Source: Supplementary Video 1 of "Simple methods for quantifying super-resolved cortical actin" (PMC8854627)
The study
The authors develop image-analysis workflows that measure the cortical actin mesh in super-resolved images of cultured human A549 cells. One workflow measures the gaps enclosed by actin filaments ("corrals") rather than the filaments themselves.

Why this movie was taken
To try the corral workflow on live cells. An A549 cell expressing LifeAct-mEGFP, which labels actin, was filmed by TIRF at 100 frames per second for 10 s; each 100 frames were reconstructed by SRRF into one super-resolved frame, giving 10 frames at 1 per second (clock 0 to 9 sec). Left: the SRRF image, brighter colours meaning more signal. Right: apparently the same field after the paper's processing (threshold, erosion, watershed), with white areas as identified corrals and black as the boundaries between them; the panels carry no labels, so this is inferred from the text. Scale bar 1 µm. No drug is named in the caption or frames; the cell is probably untreated, but this is not stated.

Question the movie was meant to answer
Can the corrals be followed frame by frame in a live cell, and what, if anything, happens to their size and shape over 10 s?

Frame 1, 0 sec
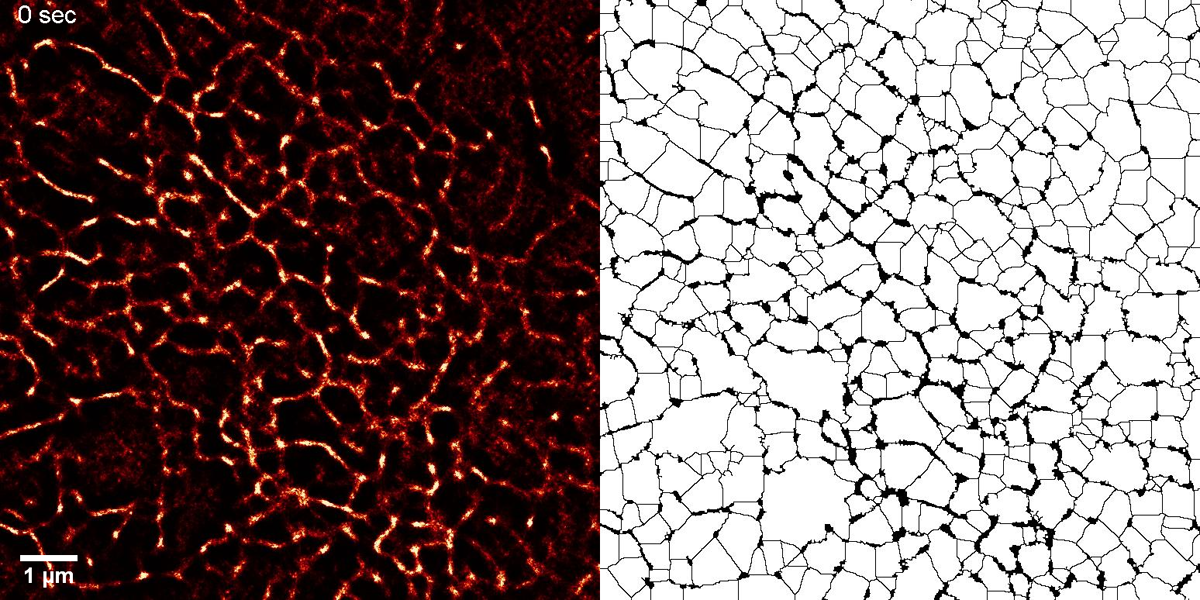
The ventral cortex of this A549 cell is an open, interconnected actin mesh pressed against the membrane, within the thin layer that TIRF illuminates. LifeAct-mEGFP binds filamentous actin, so its bright strands are probably bundles or closely packed filaments, and its dimmer strands thinner ones. In animal cells generally, Arp2/3 and formins build such a cortex, crosslinkers and myosin II connect and tension it, ERM proteins tether it to the membrane, and cofilin helps dismantle it. The gaps, or corrals, can restrict the diffusion of membrane proteins. None of these partners is labelled here. The experiment asks whether individual corrals persist, deform, merge or split over 10 s; each image pools one second, so faster motion is averaged out.

At this starting point the mesh is uneven. Strands curve and meet at bright junctions to enclose polygonal gaps, mostly well under a micrometre across, while longer, straighter strands run through the upper left. A few corrals in the lower part of the field exceed a micrometre, where LifeAct is sparse or diffuse. Thick boundaries in the segmented map follow clear actin strands, but many hairline ones are probably watershed divisions across weak signal, especially in the hazy upper right, so not every corral is necessarily fenced by actin. One frame cannot show turnover.

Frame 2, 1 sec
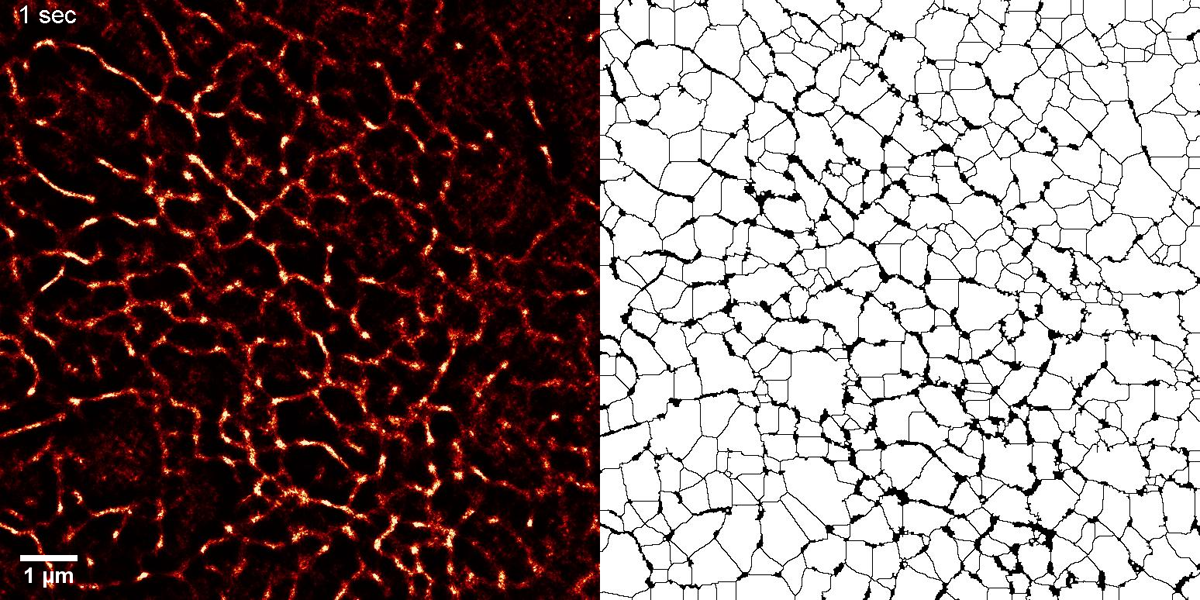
The cortex keeps its main architecture over this second. Most bright LifeAct strands and their junctions stay in place, including the long strands of the upper left and the branched network below the centre, with only small differences in brightness and outline. That fits a crosslinked, membrane-attached mesh. In other animal cells, cortical actin turns over in seconds to tens of seconds, so one second should replace only part of it.

The largest corrals in the lower part of the field appear to split: the map now divides them with straight hairlines, while their thicker borders largely persist. No clear new actin strands follow these divisions, so the splitting is probably the watershed responding to faint, fluctuating signal rather than filaments assembling across the gaps. Thin or briefly present filaments below detection remain possible. This strengthens the earlier caution about hairlines: corrals bordered by thick actin can already be followed, but the apparent shrinkage of the largest ones is not yet evidence of remodelling.

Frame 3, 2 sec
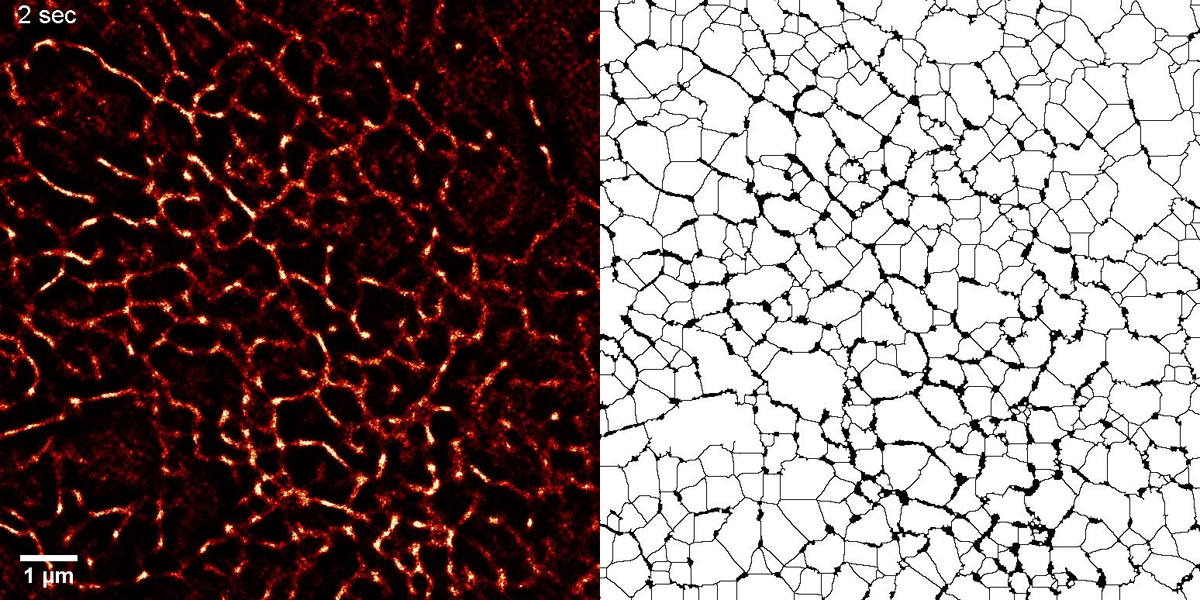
The cortex again holds its framework while weaker links fluctuate. Below the centre, the main LifeAct strands and junctions keep their positions, and several corrals they enclose remain recognisable with nearly the same shape. No coordinated drift or contraction is visible, so any myosin tension is probably balanced by crosslinks and membrane attachment on this timescale, though neither is labelled.

Several neighbouring corrals in the lower left now merge into one large corral, and a partial divider disappears from a corral below the centre. No clear LifeAct strand is lost at either place. These reversals of scale probably reflect weak signal crossing the segmentation threshold rather than filaments being severed, which supports the earlier reading of the hairlines.

A curved strand right of the centre gives a more continuous corral border. Filaments may have been added or bundled there, or moved closer to the membrane, but one second's brightening could also be fluctuation; it must persist to count as remodelling.

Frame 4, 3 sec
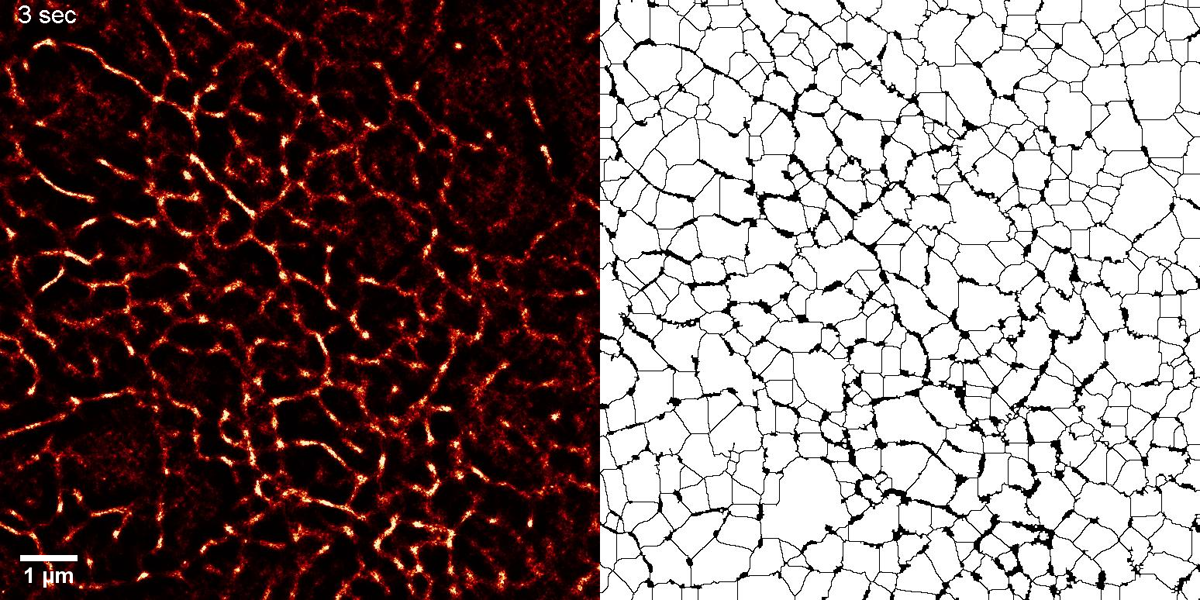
The cortical framework stays in place for a third second, while its weakly labelled regions keep changing how they are divided. The curved actin strand just above the corrals below the centre, and the strands and junctions around those corrals, hold their positions, as expected if crosslinks and membrane attachment keep this part of the mesh stable for seconds.

The large lower-left corral that merged a second ago is split again by hairlines, falling from about 1.7 to 0.6 µm². Between it and the corrals below the centre, several small compartments fuse back into one corral of about 1.7 µm², close to the shape and size this gap had at 0 sec. LifeAct shows no matching strand gained or lost at either site. Return to an earlier outline, with splitting and merging at once, argues against overall contraction or loosening. It fits faint signal crossing the threshold around a fence that has not moved, though very thin filaments could contribute.

The curved border right of the centre stays continuous, with LifeAct about as strong as at 2 sec. The rise has not been lost, but it is small enough to lie within second-to-second variation, so filament addition is still not shown.

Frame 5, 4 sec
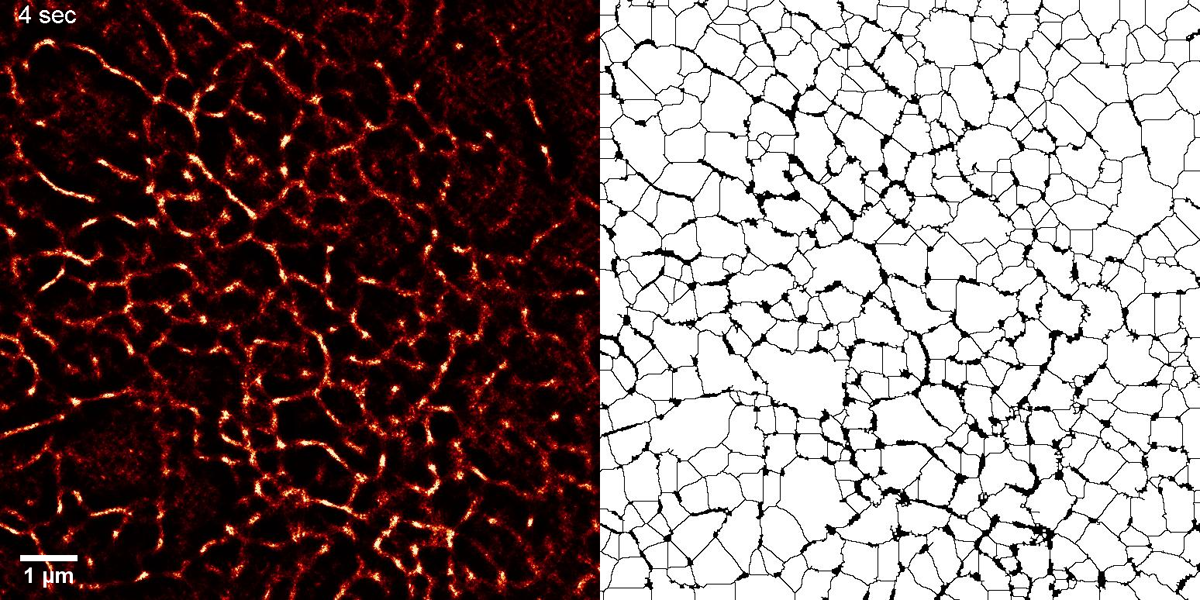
The cortex keeps the same framework four seconds in. The curved LifeAct strand near the centre and the junctions along it have not moved appreciably, and a corral just to its right, partly fenced by thick actin, keeps nearly the same outline. Connected bundles therefore seem to outlast the fluctuations around them, although actin subunits could be exchanging within a strand without shifting it.

The lower-left corral reopens to about 1.2 µm², the area it had at 0 sec. The gap between it and the curved strand changes most, doubling from about 0.8 to 1.6 µm² and also returning to its starting size. A rounded corral above and right of the centre loses hairline dividers too, while much of its curved rim remains. In none of these places does a distinct strand disappear. Gaps that keep returning to the same outline point to a lasting fence with poorly detected dividers rather than filament severing. LifeAct binds F-actin only with micromolar affinity (PMC7717565), so probe fluctuations could contribute, as could thin filaments moving in and out of the TIRF layer.

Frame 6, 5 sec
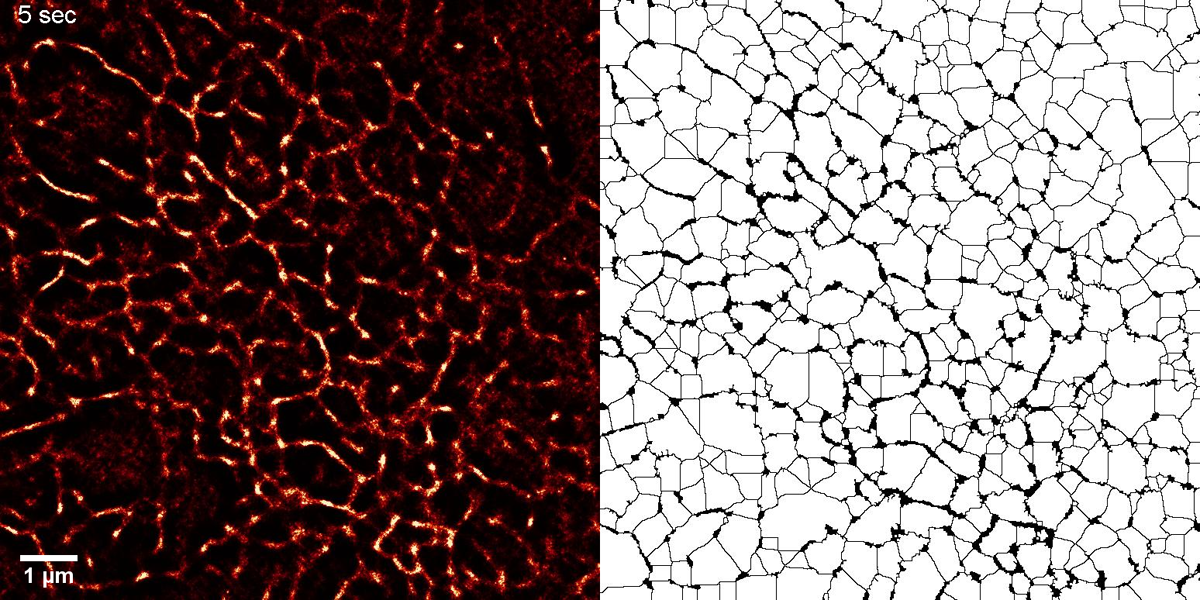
The actin framework holds for a fifth second, while the subdivisions inside its larger gaps are redrawn again. The curved LifeAct strand near the centre and the strands bounding the corrals below it keep their courses, so the connected bundles still behave as a stable, probably crosslinked scaffold.

The lower-left corral that opened at 4 sec is divided once more, and its large neighbour toward the centre is cut by one straight line, leaving a compartment of about 0.6 µm² where 1.6 µm² was open. No distinct LifeAct strand appears along these divisions. This third split of the lower-left space fits flickering detection of sparse signal better than filaments crossing it and being severed each second.

Even a corral with thick actin sides is affected. The one just beneath the curved strand drops from about 0.8 to 0.5 µm² when a thin hooked divider returns, although its surrounding strands stay put. The strand beneath this group of corrals changes little, with LifeAct only about 3% higher, too small a rise to indicate bundling.

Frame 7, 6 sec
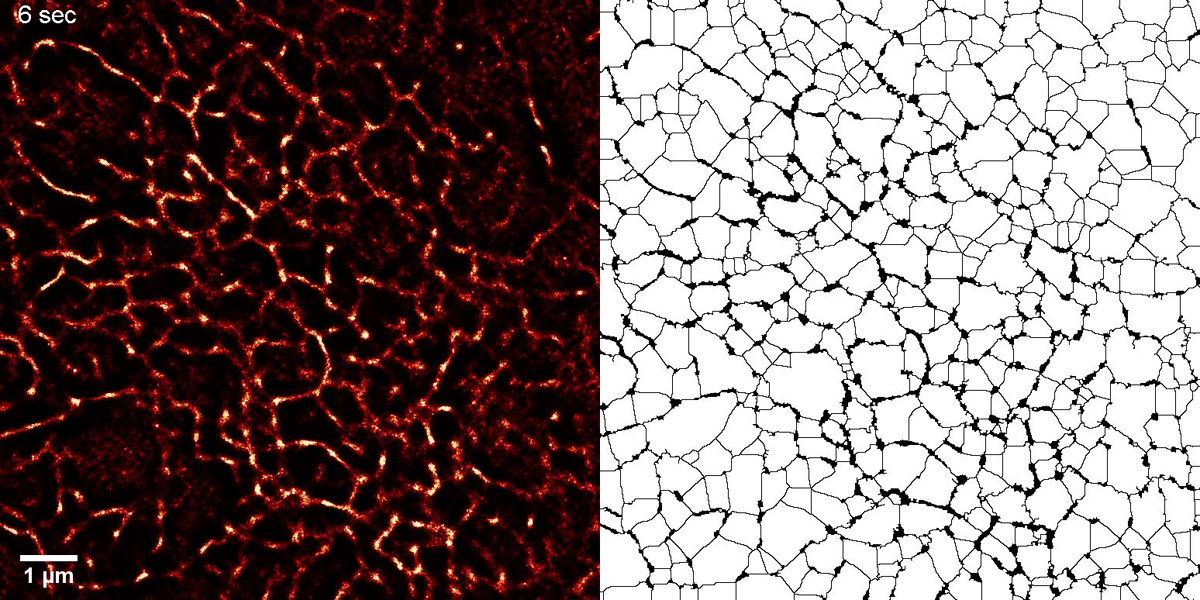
The actin scaffold persists into a sixth second, and the corrals it fences remain traceable. The curved LifeAct strand near the centre keeps its course, and short thick borders right of the centre occupy almost the same places, as does the isolated strand in the hazy upper right. That lone strand suggests that some bundles hold position even where little surrounding mesh is detected, perhaps through membrane attachment or actin too sparse to resolve.

The gap on the concave side of the curved strand loses a grid of straight dividers and opens into one corral of about 0.8 µm². The large neighbour that was cut at 5 sec reopens from 0.6 to 1.2 µm², and the lower-left space widens again to about 1.1 µm². No LifeAct strand disappears with these lines. Meanwhile, new hairlines subdivide gaps right of the centre, so there is still no overall expansion or contraction.

The strand beneath the corrals below the centre keeps a continuous border and a LifeAct level no lower than at 5 sec, so this part of the scaffold is steady. A short hooked strand to the left of those corrals is dimmer than a second ago by about 15% relative to the field. Filaments may have been lost, or moved away from the membrane, but the change must persist to count as remodelling.

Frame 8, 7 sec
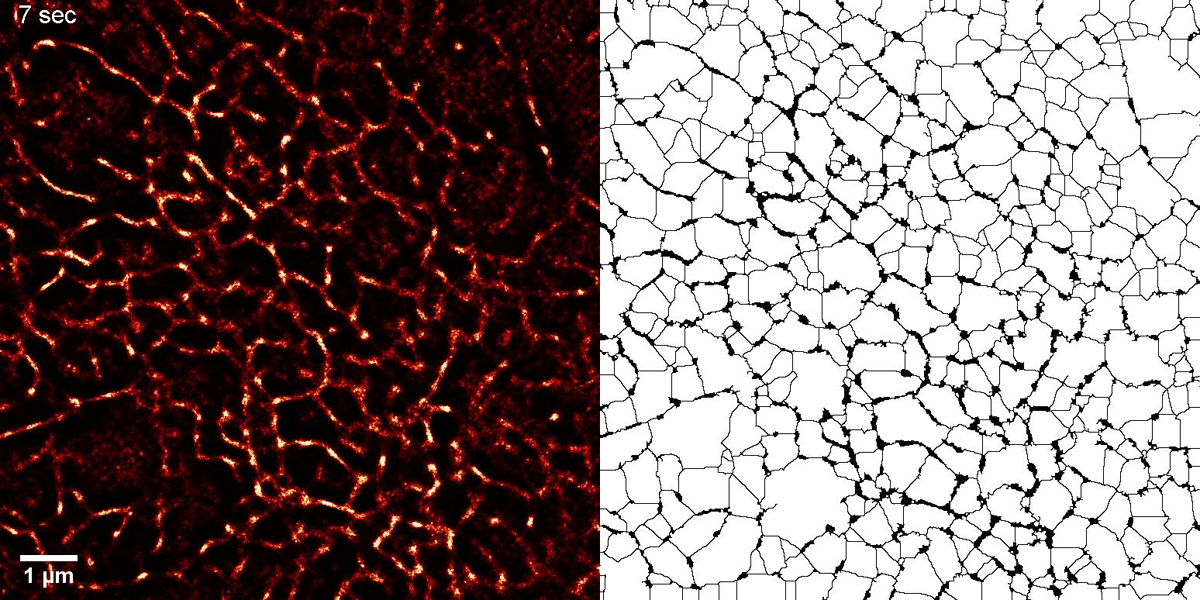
The actin scaffold holds for a seventh second, and the largest change falls where the mesh is sparsest. Below and to the left of the corrals below the centre, several compartments merge into a corral well over a micrometre across. LifeAct was already weak there and no distinct strand is lost, so failed detection of faint signal again explains this better than severing, although unresolved thin filaments cannot be excluded.

The corral enclosed by the lower end of the curved strand shows the reverse. Its curved side and lower border persist, but a hairline now cuts across its middle without a clear new LifeAct strand. Even a well-fenced corral can therefore appear to halve in area while its fence stays put. Position and continuity of the thick borders remain a better guide to cortical remodelling than single-frame corral area.

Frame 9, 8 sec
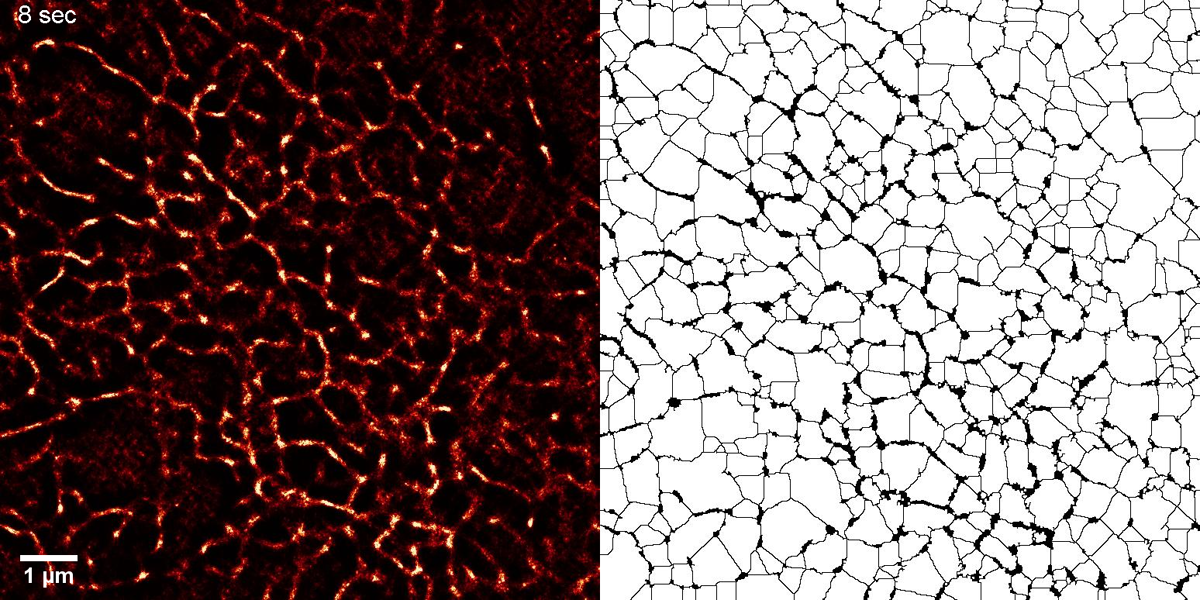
The actin scaffold keeps its layout for an eighth second, and the sparse regions are again redrawn without a matching change in actin. The curved LifeAct strand near the centre and its junctions hold their course. So does the lone strand in the hazy upper right, which now marks a useful contrast: just below its lower end several compartments fuse into one large corral, while the open space beside it is cut by straight lines. LifeAct shows no clear strand lost or gained at either site, so faint signal crossing the threshold remains the likeliest cause.

The oversized corral that opened below and left of the centre at 7 sec is partly divided again, to about half its area, which supports failed detection rather than severing.

A short strand to the lower right of the centre gives a firmer border in the map, but its LifeAct rises only about 5% and stays below its level in the first seconds. That is within ordinary second-to-second variation, so neither filament addition nor bundling is needed to explain it.

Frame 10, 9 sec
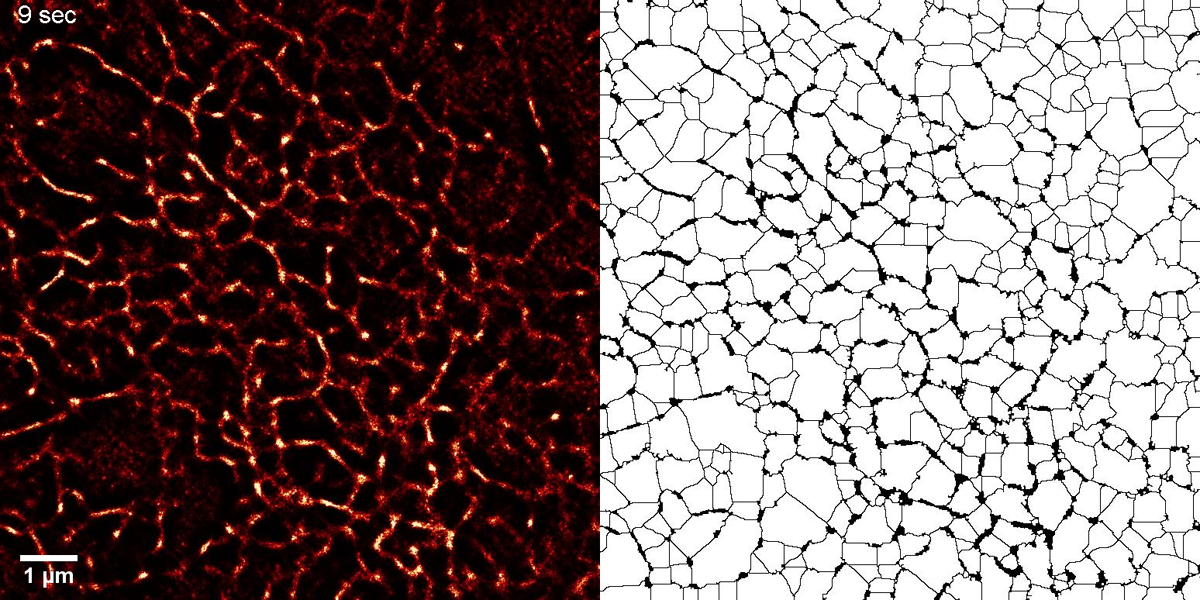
The cortex ends the 10 s with its connected framework largely intact, while its weakly labelled spaces are still being redrawn. The curved LifeAct strand near the centre and the borders below it keep their courses, so this part of the mesh probably stays crosslinked and anchored even if subunits exchange within strands.

The sparse lower-left space opens into a larger corral with no distinct strand lost. In the gap beside the curved strand the divider takes a stepped course with no clear filament along it. Above and right of the centre, a rounded corral loses dividers, as at 4 sec, while LifeAct along its rim barely changes. The short strand noted at 8 sec has dimmed again, so its firmer border did not mark lasting assembly.

Slow change within strands is detectable. The hooked strand left of the corrals below the centre has kept losing LifeAct and is now about a third dimmer than at 0 sec, against 6% for the whole field, which is probably bleaching. It thins without moving, as partial filament loss or retreat from the membrane could produce.

Well-fenced corrals can therefore be followed by their fences. Apparent splitting and merging mostly reflects uncertain detection, without clear overall contraction or expansion.

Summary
The ventral cortex of this A549 cell is a connected actin mesh lying against the membrane. In animal cells generally, nucleators such as Arp2/3 and formins build it, crosslinkers and myosin tension it, ERM proteins anchor it, and cofilin helps dismantle it; only actin is reported here, through LifeAct-mEGFP. From 0 to 9 sec the bright strands and junctions kept nearly the same layout, including the curved strand near the centre and the long strands of the upper left. That probably reflects crosslinking and membrane attachment. Weakly labelled gaps were redrawn almost every second: the lower-left space was open (1.1 to 1.7 µm²) at 0, 2, 4, 6, 7 and 9 sec and more divided at 1, 3, 5 and 8 sec, and a larger gap below and left of the centre regained nearly its starting area, 2.0 µm², at 3 and 7 sec. No matching strand was clearly gained or lost. Beneath this flicker the mesh changed slowly: similarity between LifeAct images fell steadily with the time between them, and some stretches faded in place, one by about a third. Bleaching (6% of total signal) and nonlinear SRRF brightness may contribute. No coordinated contraction, expansion or drift was visible.

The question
The movie answers it partly. Corrals fenced by actin can be followed: two neighbours below the centre stayed at 0.39 to 0.43 and 0.47 to 0.56 µm² throughout. In another live-cell study, cortical actin was also fairly persistent over 2 s (PMC5500227). But a fence does not guarantee a stable measured area. The corral just beneath the curved strand switched between about 0.8 µm² (0, 2, 3, 4 and 7 sec) and 0.5 µm² (1, 5, 6, 8 and 9 sec) as one thin divider came and went. Corrals in sparse regions lose their identity between frames. Most thin boundaries recur: about four-fifths of their length is found within roughly 50 nm a second later, against under half by chance, so many probably follow real, weaker actin. Those that vanish lie over LifeAct about a fifth as strong as at thick borders, and that signal falls only about 10% as they go, which fits threshold crossing, although thin filaments cannot be excluded. Median corral area stayed at 0.15 to 0.17 µm² with no trend, and median elongation did not change. Ten seconds in one cell shows the start of slow remodelling but not its course.

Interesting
First, several isolated bright spots, including one near the top and one toward the lower right, stay in place to within about 20 nm from 0 to 9 sec. They could be actin nodes, endocytic sites or filaments seen end-on. Their persistence is clear, their identity uncertain; two-colour TIRF with clathrin or Arp2/3 over a minute would help.

Second, a lone strand in the upper right holds its position with little resolved mesh around it, so direct membrane or adhesion anchoring may suffice. I am moderately confident of its stability, but not its cause. Paxillin or ezrin imaging, then ERM inhibition, would test this.

Third, the hooked strand left of the corrals below the centre thins without moving. Filament loss, unbundling or retreat from the membrane could each do this; confidence in the fading is moderate. LifeAct can itself compete with cofilin and myosin for actin (PMC7717565), so a longer movie with a second, low-expressed actin probe would be the best test.

